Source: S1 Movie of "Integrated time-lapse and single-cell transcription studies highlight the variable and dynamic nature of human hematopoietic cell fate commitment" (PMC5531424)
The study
The authors isolate CD34+ blood stem and progenitor cells from human umbilical cord blood, stimulate them with early-acting cytokines, and combine time-lapse tracking of single cells and their progeny with single-cell gene expression measurements, to examine the dynamics and time scale of fate commitment.

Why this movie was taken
It is one of three example movies of clones used to record division history and cell shape. Earlier work described two shapes: polarised (lamellipodia at one end, a large protrusion called the uropod at the other) and round. One founder cell starts in a PDMS microwell (125 µm wide, 60 µm deep) in serum-free medium with FLT3, SCF, TPO and IL3. Phase contrast, 20X objective, no fluorescent marker; one panel showing one well. Images were acquired every minute; the movie is accelerated, and the interval between its frames is not stated. The red clock gives hours, from 0.0 to 136.5 h. No scale bar.

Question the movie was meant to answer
What shapes do the founder cell and its descendants take over time, and do these shapes change within a cell's life or across divisions?

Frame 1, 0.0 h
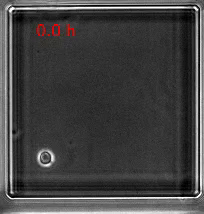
The system is a single human CD34+ cell from cord blood, a population that mixes rare stem cells with progenitors of several blood lineages. Such cells are known to be mostly out of cycle when isolated. FLT3, SCF and TPO receptor signalling, together with IL3, supports their survival, draws them into growth and division, and permits differentiation without dictating one lineage. Shape reports the state of the cytoskeleton: in other motile leukocytes, Rac-driven actin pushes out lamellipodia at the front while RhoA and myosin contract the rear into a uropod, whereas a round cell lacks this front–rear axis. Because the microwell confines the clone, every descendant can be traced to this founder, and the movie can test whether shape is fixed, fluctuates within one cell's life, or changes at division.

At 0.0 h the founder is alone and round, with a smooth, intact, phase-bright margin and neither lamellipodium nor uropod. Taking the well as 125 µm wide, it is about 8 µm across, the size of a small lymphocyte-like cell, which fits a progenitor that has not yet grown, probably still in G0 or early G1. One frame cannot show whether it moves, and roundness says nothing yet about its fate, since freshly handled cells are often round before they spread.

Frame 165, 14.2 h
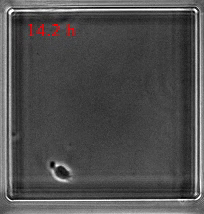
The founder breaks symmetry within half an hour and then switches between polarised and round forms many times without dividing. It first bears an axis at 0.5 h, but is rounded again, at times with only a short process, around 1.5, 2.6, 4.9 and 6.2 h, is fully round at 7.7 h, and is compact and bright at 8.5 and 11.8 h. Between these times it is drawn out into beans, commas and spindles, and a form rarely outlasts half an hour. Round cells can look bright when they lift off the floor, so some of these changes may include tilting, but the darker, flat, round form at 7.7 h has no hidden tail to explain it.

From 13.7 h a compact knob on a narrow neck appears, probably the first clear uropod, and at 14.2 h it lies opposite a pointed, uneven edge that may be the lamellipodial front. A bleb or attached fragment could look similar, but the repeated reshaping argues against a dying cell.

Shape therefore fluctuates within minutes in this one cell's life, so it cannot by itself mark a stable fate. Probably actin protrusion and myosin contraction repeatedly assemble and lose polarity. This unstable axis brings little travel: the cell stays within about 16 µm of ground throughout. It has enlarged little, consistent with a cell still preparing for its first division.

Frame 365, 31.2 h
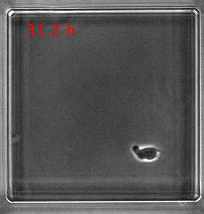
The founder becomes a motile, polarised cell, still undivided at 31.2 h. It is compact and bright once more at 16.2 h, then keeps a knob or tail at most times and leaves its starting corner. Between 18.3 and 19.9 h it covers about 80 µm to reach the opposite wall, close to 0.9 µm/min, with its knob trailing at 18.8 and 19.3 h, as expected for a uropod. After exploring that side, it crosses back along the lower wall from 29.2 to 30.4 h and returns at once: it is again past the middle of the well by 31.2 h.

The rear structure is remodelled along the way: the cell is a blunt bean without a knob at 25.5 h, a comma with a long tail at 28.4 h, and knobbed on its outward run at 29.7 h. It shortens to a nearly round form at 31.0 h, in mid-run, and is knobbed 15 minutes later, with a fine process at the other end. This loss and return favours a dynamic uropod over the attached fragment considered earlier. Polarity now seems to be the prevailing state, while its geometry fluctuates, probably as actin protrusion and myosin contraction shift around the cortex.

The body also covers more area, suggesting cytokine-driven growth before the first division, although flattening could contribute.

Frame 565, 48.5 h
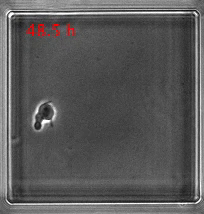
The founder remains one undivided, strongly polarised and motile cell through 48.5 h, now patrolling the whole well. It crosses from wall to wall many times, pausing in corners in between: one crossing of about 90 µm takes from 41.8 to 42.8 h and another of about 100 µm from 47.2 to 48.2 h, each near 1.5–1.7 µm/min. Its typical step speed, about 1.6 µm/min, is roughly three times that of its first 14 h. Stable polarity and fast travel thus appear together in the same cell.

After long steps the knob nearly always lies on the side the cell has come from, even as its direction reverses. This strengthens its identity as a uropod at a contractile rear, probably held by RhoA–myosin activity and rebuilt or swung around at each turn. At 42.8 and 46.1 h two projections share that side, so the rear may briefly split; a single one is back 15 minutes after the first of these. At 48.5 h a thin side process appears, perhaps marking another turn after the wall.

Polarity looks sustained from about 33 h, while its geometry fluctuates. No mitotic rounding is seen. In other work on single cord-blood stem cells, the first division was always slower than the second, because it includes the exit from G0 (PMC4359055).

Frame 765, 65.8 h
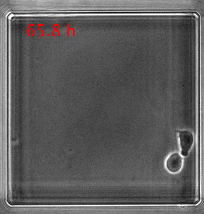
The founder rounds up and divides at about 65 h, giving two equal round daughters that must each build a new axis. Until about 62 h it goes on crossing the well, some 90–105 µm in roughly an hour, with the knob trailing the long steps despite reversals. The knob is large at 59.9 h, and the whole cell now covers nearly twice the area of its first hours, consistent with growth before mitosis.

From 61.3 h the neck widens, and by 63.7 h the knob has merged into a thick ovoid that still crawls to the right wall behind a fine front process. The cell is ovoid at 64.8 h and a sphere about 14 µm across at 65.0 h, probably in mitosis, and by 65.3 h two round daughters touch. The loss of the uropod thus precedes rounding by about an hour, probably because actomyosin is redistributed around the whole cortex.

Both sisters are still round at 65.5 h. At 65.8 h one is polarised, with a broad front and a narrow knob touching its round sister. Because neither had an axis just before, the mother's uropod was not passed on to one daughter as a standing structure. The sisters differ for now only in when they repolarise, and a single pair does not show divergent fate.

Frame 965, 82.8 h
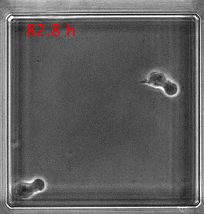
Both daughters take the founder's polarised, motile form within an hour of division, but stay coupled rear to rear for about four hours before they part. The round sister has its own knob by 66.0 h, only about 15 minutes after the first, so the difference at 65.8 h was delayed repolarisation rather than a lasting inequality. From then until 69.7 h the two knobs touch or nearly touch in every sampled frame while the fronts point apart and the pair pivots along the lower wall. This tug-of-war without separation suggests a link, either an uncut bridge left from cytokinesis or adhesion between uropods. Phase contrast cannot tell these apart. By 69.9 h they are free, and one covers about 40 µm in the next 15 minutes, so the link had been holding motile cells back.

The sisters then behave differently. From 72.5 to 79.3 h one stays near the lower right corner, its body swinging around its knob, while the other keeps crossing the well. By 80 h both roam again, so this too is a passing state. Both remain elongated or two-lobed throughout, and some knobs thicken to roughly 8–9 µm by 82.8 h, perhaps as more cytoplasm collects at the rear. A dumbbell can suggest cytokinesis, but no third cell appears, which argues for uropods. Neither daughter has divided in these 17 h.

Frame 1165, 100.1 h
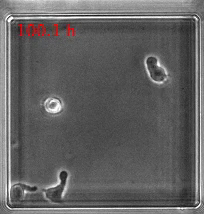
The clone goes from two cells to four by two divisions about 3 h apart. One daughter keeps crawling until it rounds up by 90.8 h; at 91.6 h it has split into two equal round cells, which bear uropods by 92.1 h and part by 92.4 h. The other settles in one place from 85.4 h, where it alternates between a dumbbell and a compact bright form. Its knob merges into a thick oval from about 92.4 h, it is a sphere about 14 µm across from 94.2 to 94.7 h, probably in mitosis, and it has divided by 94.9 h. Its daughters repolarise one after the other, by 95.7 and 96.0 h, and are apart by 96.5 h. Counted from the first division, the two cycles last about 26 and 30 h. Rounding around division takes under an hour and a new axis appears within about an hour, so each division resets shape only briefly. These sister pairs separate sooner than the first pair did.

At 100.1 h three cells keep uropod-like knobs, while one is round, compact and phase-bright. It is one of the two younger cells, it has stayed in the same place since about 96.5 h, and it switches between this form and a knobbed dumbbell from one 15-minute sample to the next. That is too fast and too reversible for mitosis or death. The cell may be standing on its uropod and tipping in and out of view, or briefly pulling the uropod in.

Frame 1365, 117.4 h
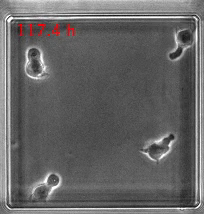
All four cells remain and keep the polarised form, with no division in this interval, but they differ in how far they travel. The compact bright cell seen at 100.1 h was neither dying nor lastingly depolarised: it shows a knob at 100.4 h, keeps alternating between the two looks until about 105 h, and hardly leaves its place. From about 106.6 h another cell settles near the lower left corner, and it too turns compact and bright, at 111.5–112.0 h and again at 114.0 h, with knobbed forms between. A further cell looks the same at 114.6 h in the middle of the well. The others meanwhile cross the well repeatedly. Cell number never rises, so this form is not mitotic rounding; it belongs mostly to cells that stay put, as expected if they tip up on an anchored rear, although brief loss of polarity remains possible. In cultured human megakaryocyte–erythroid progenitors, motility differs between fates (PMC9519589), but here nothing reports fate.

Cells meet at 105.8 and 108.6 h and then disperse, so chance contact does not hold them together.

At 117.4 h, two cells have knobs about 8 µm across, while two keep narrow ones. Similar thickening preceded earlier divisions, so it may reflect late-cycle growth. At about 22–26 h after birth, these cells are near the previous cycle lengths.

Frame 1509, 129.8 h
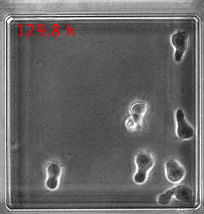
The clone expands from four cells to eight through four staggered divisions, at about 120.5, 122.3, 123.8 and 125.9 h. Since their mothers were born at 91.6 or 94.9 h, cycles last about 26–34 h, and cousins stay only loosely synchronous. Each mother is a sphere, about 13–14 µm across where measured, for an hour or less before it splits, probably through cortical actomyosin tension, and the daughters bear uropods within about an hour.

The upper left cell draws in its thick knob by 119.2 h, is rounding at 119.5 h and has split by 120.5 h. The cell near the lower left corner, settled there since about 106 h, alternates between compact bright and two-lobed forms from 119.2 h. It is still two-lobed at 124.9 h and rounds fully only at 125.1–125.6 h, so its earlier brightness was not a long mitosis.

Sister pairs again begin rear to rear. Three of them part within about 1–2 h. The pair born at 122.3 h near the right wall does not: from 122.8 to 129.8 h its two knobs meet or nearly meet at almost every sampled time, and the two bodies overlap at the rest, while the pair turns and travels across the well. Such a lasting link could be an uncut cytokinetic bridge or uropod adhesion.

At 129.8 h this pair overlaps as a bright central cluster, and one other cell is ovoid without a clear uropod. The count is eight, and polarity remains the clone's prevailing form, interrupted around division.

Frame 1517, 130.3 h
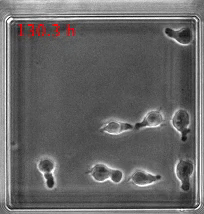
All eight cells are now polarised and crawling, and none divides in this half hour. The bright central cluster resolves by 130.0 h into two cells, showing that its odd look came from overlap or tilting. They are the sisters born at 122.3 h: their uropods still face and nearly touch at 130.3 h, eight hours after their mother split, so a lasting bridge or adhesion between kin explains their closeness better than a chance meeting.

The ovoid cell probably has a uropod by 130.0 h, so polarity can appear, or come back into view, within about 15 minutes. If I match it correctly, it then moves up the right-hand side with its knob trailing, nearly 30 µm in under 20 minutes, about 1.6 µm/min. That equals the founder's typical step speed while it patrolled, so crawling speed is much the same three generations later.

One cell moving left trails a knob about 8 µm wide. Since the first of the last four divisions came at 120.5 h, it is at most about 10 h old, which weakens knob thickening as a strictly late-cycle sign.

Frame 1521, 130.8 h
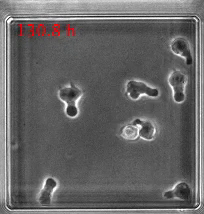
The eight cells keep crawling and none divides; polarity persists while the axis is reoriented within minutes. If matched correctly, the thick-knobbed cell crosses about 56 µm in half an hour, nearly 2 µm/min, with its uropod trailing and fine processes at the front. The lower-left cell reverses: its knob stays almost in place while the body swings from one side to the other, as if the uropod were an anchored pivot, perhaps through adhesion. The uppermost cell also turns about in roughly 15 minutes, and a cell at the right wall branches before one probably the same crawls inward, consistent with competing protrusions resolving into one front.

The central sister pair moves from nearly touching uropods to body contact, and one partner becomes round and bright without a visible uropod by 130.5 h. Tilting or uropod retraction could explain this; the count gives no sign of mitosis. The sisters stay together even as their bodies fold alongside each other, so their link seems to lie at the rears and to bend freely, as a bridge or a local uropod adhesion would.

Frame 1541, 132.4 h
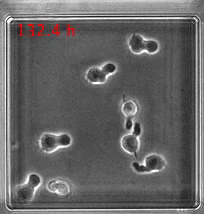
The clone stays at eight cells, and crawling cells keep a uropod while swinging their fronts around it. After its fast run, the thick-knobbed cell stops: from 130.8 to 131.6 h its uropod stays almost in place while the body swings from one side to the opposite side. It then leaves in the new direction, knob trailing. This second example strengthens the anchored-pivot idea, probably with actin building a new front while the rear stays adhesive and contractile.

The central sister that looked round at 130.8 h bears a uropod again by 131.1 h, so its polarity was hidden or only briefly lost. The cell near the lower left corner likewise turns bright and overlapped at 131.3–131.6 h, is elongated at 131.8 h, then turns bright again at 132.1 h. With no rise in number, tilting or transient rounding fits better than mitosis.

The sister pair stays joined at or near its uropods in each sampled frame to 132.4 h, even when other cells crowd it at 131.8–132.1 h, and its bodies mostly point apart. Leukocyte uropods are known to concentrate adhesion molecules, and lymphocytes and blood progenitors have been noted to cluster occasionally through them (PMC2794375), so rear-to-rear adhesion is plausible. An unresolved cytokinetic bridge would also explain why only these two cells are involved.

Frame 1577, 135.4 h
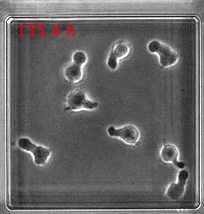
The eight-cell clone stays in a sustained polarised, motile phase, and none divides over these 3 h. Two cells, one near the lower left corner and one in the upper left, look compact and bright at 132.6 h without a visible uropod. The upper one had a knob 15 minutes before and both are knobbed at 132.9 h, again favouring tilting or very brief rounding over mitosis. At roughly 9–15 h old by 135.4 h, these cells are well short of earlier cycle lengths.

The sister pair keeps its uropods touching or nearly so from 132.4 h on, bodies mostly pointing apart, while the pair turns. Between 134.9 and 135.2 h both cells shift together by about 25 µm toward the right wall, where they lie at 135.4 h, still rear to rear. They have now been coupled for 13 h, far longer than the first pair of sisters, which parted after about four. Ordinary contacts do not hold cells together, so this link is special to these sisters. In mouse embryonic stem cells, sisters can stay connected by cytoplasmic bridges long after division (PMC7594744); whether the same holds here, or the uropods simply adhere, is a guess.

The fronts remain plastic: one splits into two lobes at 133.9 h, probably competing actin protrusions, while its single uropod persists.

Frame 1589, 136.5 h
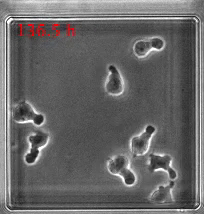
The clone ends the movie as eight polarised, crawling cells. None divides in this hour, and every cell keeps a uropod while its front is rebuilt within minutes. If matched correctly, one thick-knobbed cell covers about 90 µm between 135.4 and 136.2 h, near 2 µm/min, knob trailing. It then stops near the lower wall, and by 136.5 h its body has swung to the opposite side while the uropod has barely moved, a third example of the anchored pivot.

The sisters near the right wall keep their uropods touching or nearly so throughout, though their bodies turn. One body goes from round to four-cornered, and the other splays into a fork at the corner, probably through competing actin protrusions. Their link, now 14 h old, thus holds the rears and leaves the fronts free.

Across this clone, polarity is the prevailing form in all generations. The founder rounded repeatedly in its first 16 h; after that, rounding is brief, with full spheres around division and short compact phases in cells that mostly stay put. No lasting round branch appears. Without molecular markers, this cannot show whether the cells share a fate.

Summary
In early-acting cytokines, one cord-blood progenitor grows and divides while its cytoskeleton builds a front–rear axis, probably through actin protrusion at the front and RhoA–myosin contraction in the uropod. The founder is round at 0.0 h, first polarised at 0.5 h, and switches between round and polarised forms within minutes for about 16 h while hardly moving. It then stabilises its axis, patrols the well at about 1.6 µm/min and grows. It draws in its uropod, rounds up at 65.0 h and has divided by 65.3 h. Its daughters repolarise within an hour and divide at about 91.6 and 94.9 h. Four divisions at about 120.5, 122.3, 123.8 and 125.9 h give eight cells. Each mother is a sphere for an hour or less, and the daughters regain an axis within about an hour. From 125.9 to 136.5 h the eight cells crawl without dividing, reaching about 2 µm/min, and all bear uropods at the end.

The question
The founder is round, then polarised, and its descendants are mostly polarised. Shape changes within a cell's life: the founder alternates many times between 0 and 16 h (fully round at 7.7 h, knobbed at 14.2 h), then is steadily knobbed (48.5 h). Later, cells that stay in one place flip between a knobbed and a compact bright form within 15 minutes (96.5–105, 119–124, 132.6 h). Around division, cells lose the uropod, round up and repolarise (63–66, 90.8–92.1, 94.2–96.0, 119.5–127 h). Polarity returns in every generation (117.4, 136.5 h), with no lasting round branch.

The movie answers this clearly for the clone's prevailing shapes and for its divisions, but less so for the compact bright cells, which may be tilted rather than round. One clone, without markers, cannot link shape to fate.

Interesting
1. Sisters can stay joined rear to rear long after division. The first pair parts only after about four hours (65.8–69.9 h), most later pairs within 2 h, but the pair born at 122.3 h is still together at 136.5 h, turning and travelling as a unit. That the two stay together is well supported by frames 15 minutes apart; the cause is open. An uncut cytokinetic bridge or uropod adhesion could do it. Imaging of tubulin and midbody markers, a test for exchange of a cytoplasmic dye, and blocking of uropod adhesion molecules would separate them.

2. The uropod may act as an anchored pivot. In three matched examples (around 130.8, 131.6 and 136.5 h), the body swings to the opposite side while the knob barely moves. Tipping up on the same anchor could also explain the compact bright cells that stay put. Confidence is moderate. Adhesion imaging, three-dimensional imaging, integrin blockade or myosin inhibition could test this.

3. The first division takes about 65 h, but the next two cycles last about 26–30 and 26–34 h, and cousins are only loosely synchronous. The long delay probably includes exit from G0, as reported for single cord-blood stem cells (PMC4359055). The timing is solid for this clone, the cause a guess. A FUCCI reporter across many clones could test it, and also whether knob thickening follows cell growth, since a young cell with a thick knob weakens it as a late-cycle sign.

